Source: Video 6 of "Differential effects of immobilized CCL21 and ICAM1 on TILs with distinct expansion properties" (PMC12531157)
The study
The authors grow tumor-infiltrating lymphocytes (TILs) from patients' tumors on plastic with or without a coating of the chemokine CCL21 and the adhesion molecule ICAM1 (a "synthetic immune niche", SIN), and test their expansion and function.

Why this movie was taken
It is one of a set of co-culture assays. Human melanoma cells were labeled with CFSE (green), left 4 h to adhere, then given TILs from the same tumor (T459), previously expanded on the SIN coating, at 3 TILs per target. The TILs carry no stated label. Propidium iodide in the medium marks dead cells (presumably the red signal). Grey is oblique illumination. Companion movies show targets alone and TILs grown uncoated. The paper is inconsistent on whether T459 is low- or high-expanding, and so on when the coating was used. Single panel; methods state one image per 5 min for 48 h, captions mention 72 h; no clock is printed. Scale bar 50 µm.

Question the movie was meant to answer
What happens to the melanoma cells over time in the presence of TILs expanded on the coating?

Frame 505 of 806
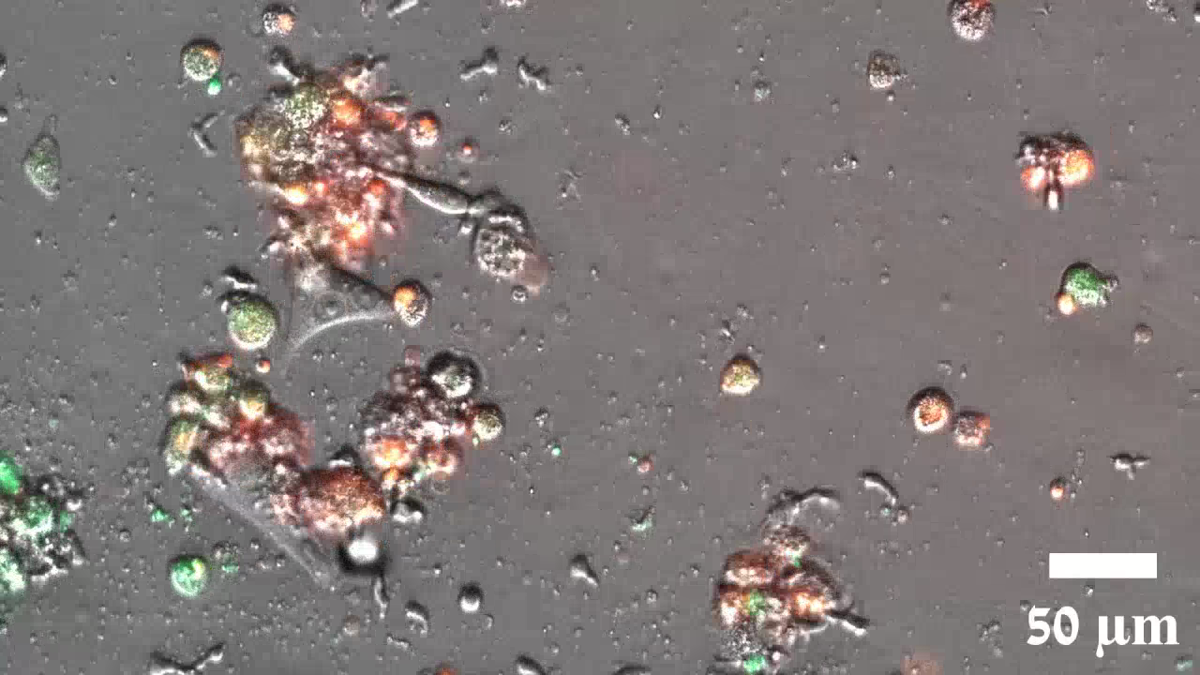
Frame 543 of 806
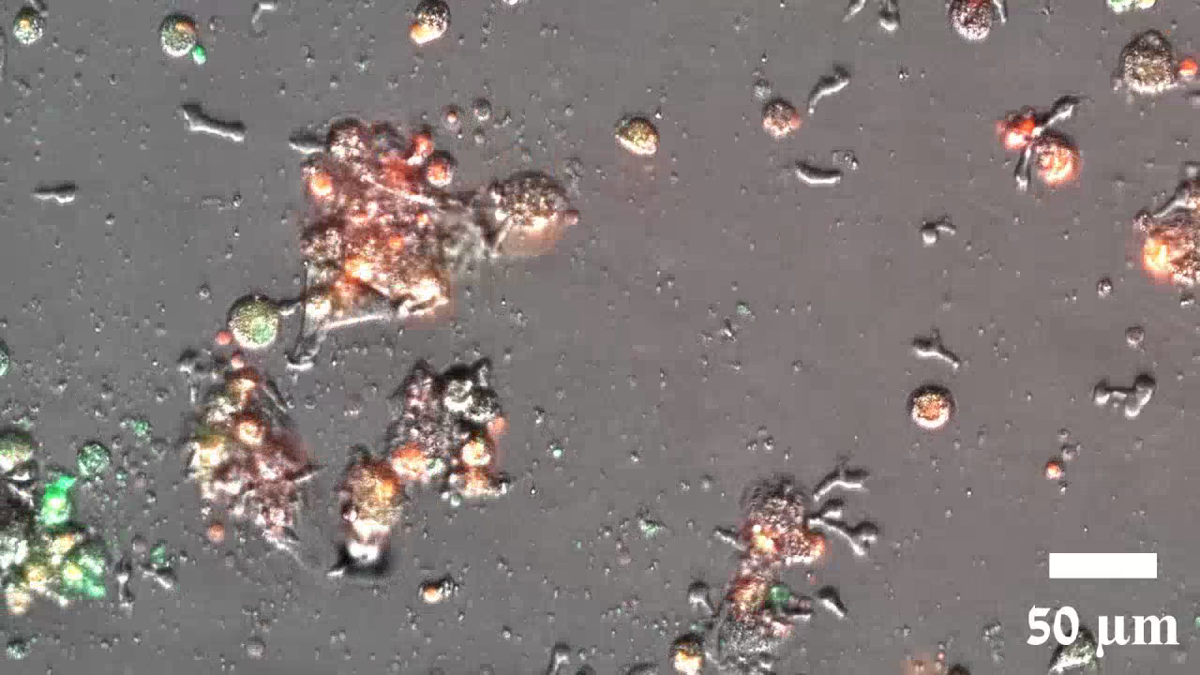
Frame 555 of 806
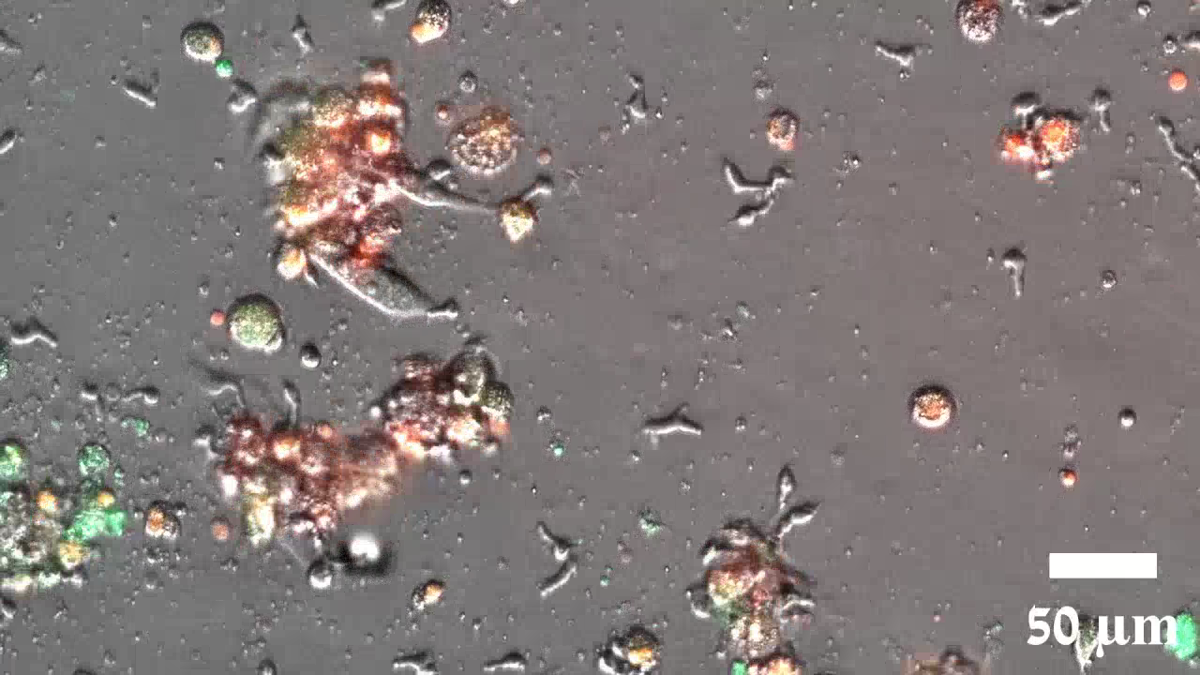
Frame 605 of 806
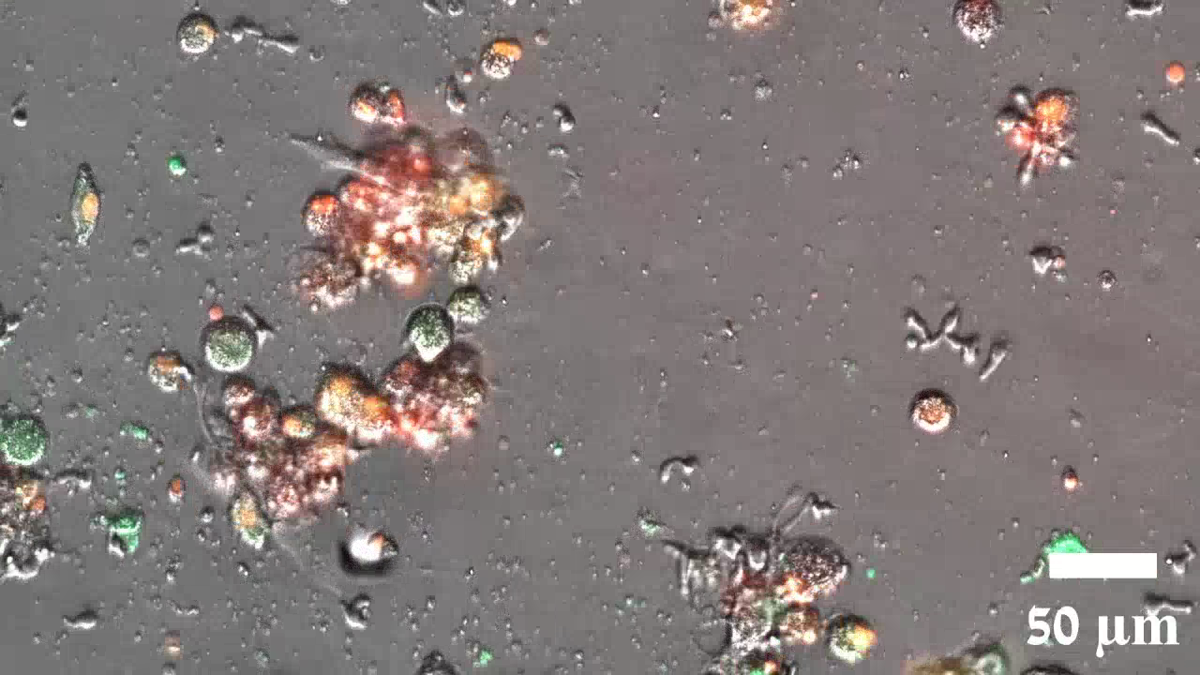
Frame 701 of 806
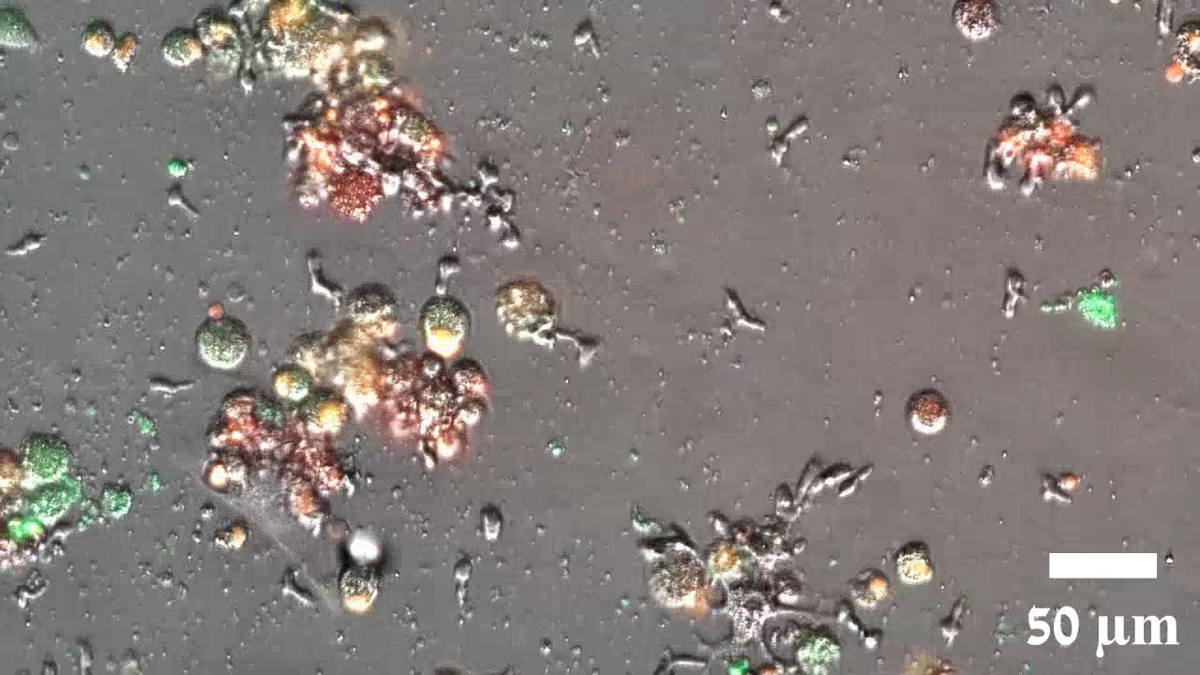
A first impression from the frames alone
A straight process keeps nearly the same orientation for about 25 h while the corpses around it rotate and exchange. Seen: a process leaves the mound toward one side at frames 505-575, a process emerges on the opposite side at frame 605, a straight element spans the mound at frames 644-667, and similar segments appear at 713-805. All slope the same way despite the rotation and drift of the mound recorded in the notes. Inference: this is one substrate-anchored axis, either the slender melanoma cell surviving beneath the corpses or a stiff retraction or matrix fibre around which TILs move the corpses. A hidden survivor would matter, because the summary counts no spread target at the end and propidium iodide area cannot reveal one. Identity across frames is not proven, and TIL-tipped tethers look similar.

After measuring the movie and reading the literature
A spread cell persists beneath the corpse mound
The straight line crossing one pile of dead melanoma cells is a single spindle-shaped cell fixed to the dish, there before the pile covered it and still there at the last frame, although whether it is alive at the end, and whether it is melanoma, was not tested.

Two tests this finding needs cannot be run on the movie: whether the hidden cell is alive at the end, and whether it is a tumor cell. What can be shown is that the straight process is one fixed, cell-shaped object.

Corpses and TILs move constantly, so a temporal median removes them and keeps what is fixed to the dish. Medians show a tapered spindle with a central bulge at the same place before, during and after burial. It can be followed back to a visible slender cell at about frames 281-311, so it lasts about 44 h. A template-free search finds the line in 14 of 14 windows from 473 and in 105 of 151 single frames from 505, against about 14 by chance. Texture along the axis stays weakly correlated over 240 frames (0.11), while the mound beside it loses correlation within about 10-20. A line turning with the mound, or unrelated tethers, would not do this. The angle is weakest in the last window, and its offset wanders by up to about 10 um. TILs gather on the tips, which explains the resemblance to tethers.

Life is likely only for the exposed period. At 509-587 the body reads 3-9 grey levels of red above background, and its left process at 607-609 is at background; corpses at 577 and 587 read 85 and 140. But one corpse read 18 and an attached dead remnant in Movie 5 14-15, so a dim dead cell is not excluded. The wide part is seen at the right at 573-587 and a broad process at the left at 607-609, which favours a living cell. The width track is too noisy to prove movement. One fan-shaped neighbour did die by 583-591, and it vanished from later medians. After 609 the body is buried; I put survival to 805 at about 60%.

It has little CFSE, but so do many spread cells in the T459 control, so melanoma and stromal cells both remain possible.

Spread outlines appear at 3 of about 5 clusters in this field, and one lies under a mound in Movie 5 (uncoated TILs); none is seen under the mounds of Movie 3. Only one was tracked.

The paper's readable passages describe potent killing and report no buried cell; Supplementary Fig. 5 could not be viewed. Melanoma persisters after T-cell attack are known. What is left as new is modest: in this one mound, red area or visible-cell counts would miss a spread cell. Washing, replating and a tumor label would decide life and identity.

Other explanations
1. Dead cell still attached: about 40% for the end of the movie. In Movie 5 a red spread remnant is seen in sampled frames from 201 to about 501, so dead cells can stay attached for many hours; that remnant reads 14-15 above background against 3-9 here.
2. Successive TIL-tipped tethers: about 4%. TILs gather at the tips (587, 635, 683, 777), but the line survives in the median of 14 of 14 windows.
3. Inert retraction or matrix fibre: about 4% before 609; later, when only thin distal segments are exposed (637-777), a fibre left by the cell is harder to exclude (about 10%). The median bulge at 665-805 speaks against it.
4. Camera, splice or background artefact: rejected; no repeated kept frames and static debris.
5. Fibroblast or other stromal cell from the patient-derived culture: about 30%. It is CFSE-poor, as are many spread cells in the T459 control.

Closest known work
Nearest, PMC11956947 (opened, passages): melanoma cells survive weeks of CTL attack as persisters. Same: residual target cells after heavy killing. Left as new: one spread cell persisting beneath a moving corpse mound, by time-lapse.
PMC9489212 (opened, passages): surviving melanoma cells sit inside outer tumor cells, and the outer cells are often killed (abstract). Differs: true cell-in-cell, here a spread cell under loose corpses.
PMC8410835 (opened, passages): many CTL contacts are sublethal and targets survive. Differs: no corpse mound in passages read.
PMC13670589 (opened, passages), same CCL21+ICAM1 niche: suggests clustering and spatial shielding in high-density untreated co-cultures. Differs: a fitted model parameter, B16 cells, no buried survivor in passages read.
PMC7581550 (abstract only): melanoma-associated fibroblasts suppress CTLs; bears on identity.

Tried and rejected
Width-centroid track as proof of migration: too noisy, with an outlier at window 413. Red along the axis as a viability test under the mound: confounded by corpses. Registration at frame 401 failed. Mound rotation not measured. The corpse patch at 607 missed its target and read the same as background. Supplementary Fig. 5 could not be displayed. Searches for corpses shielding survivors found no direct match.

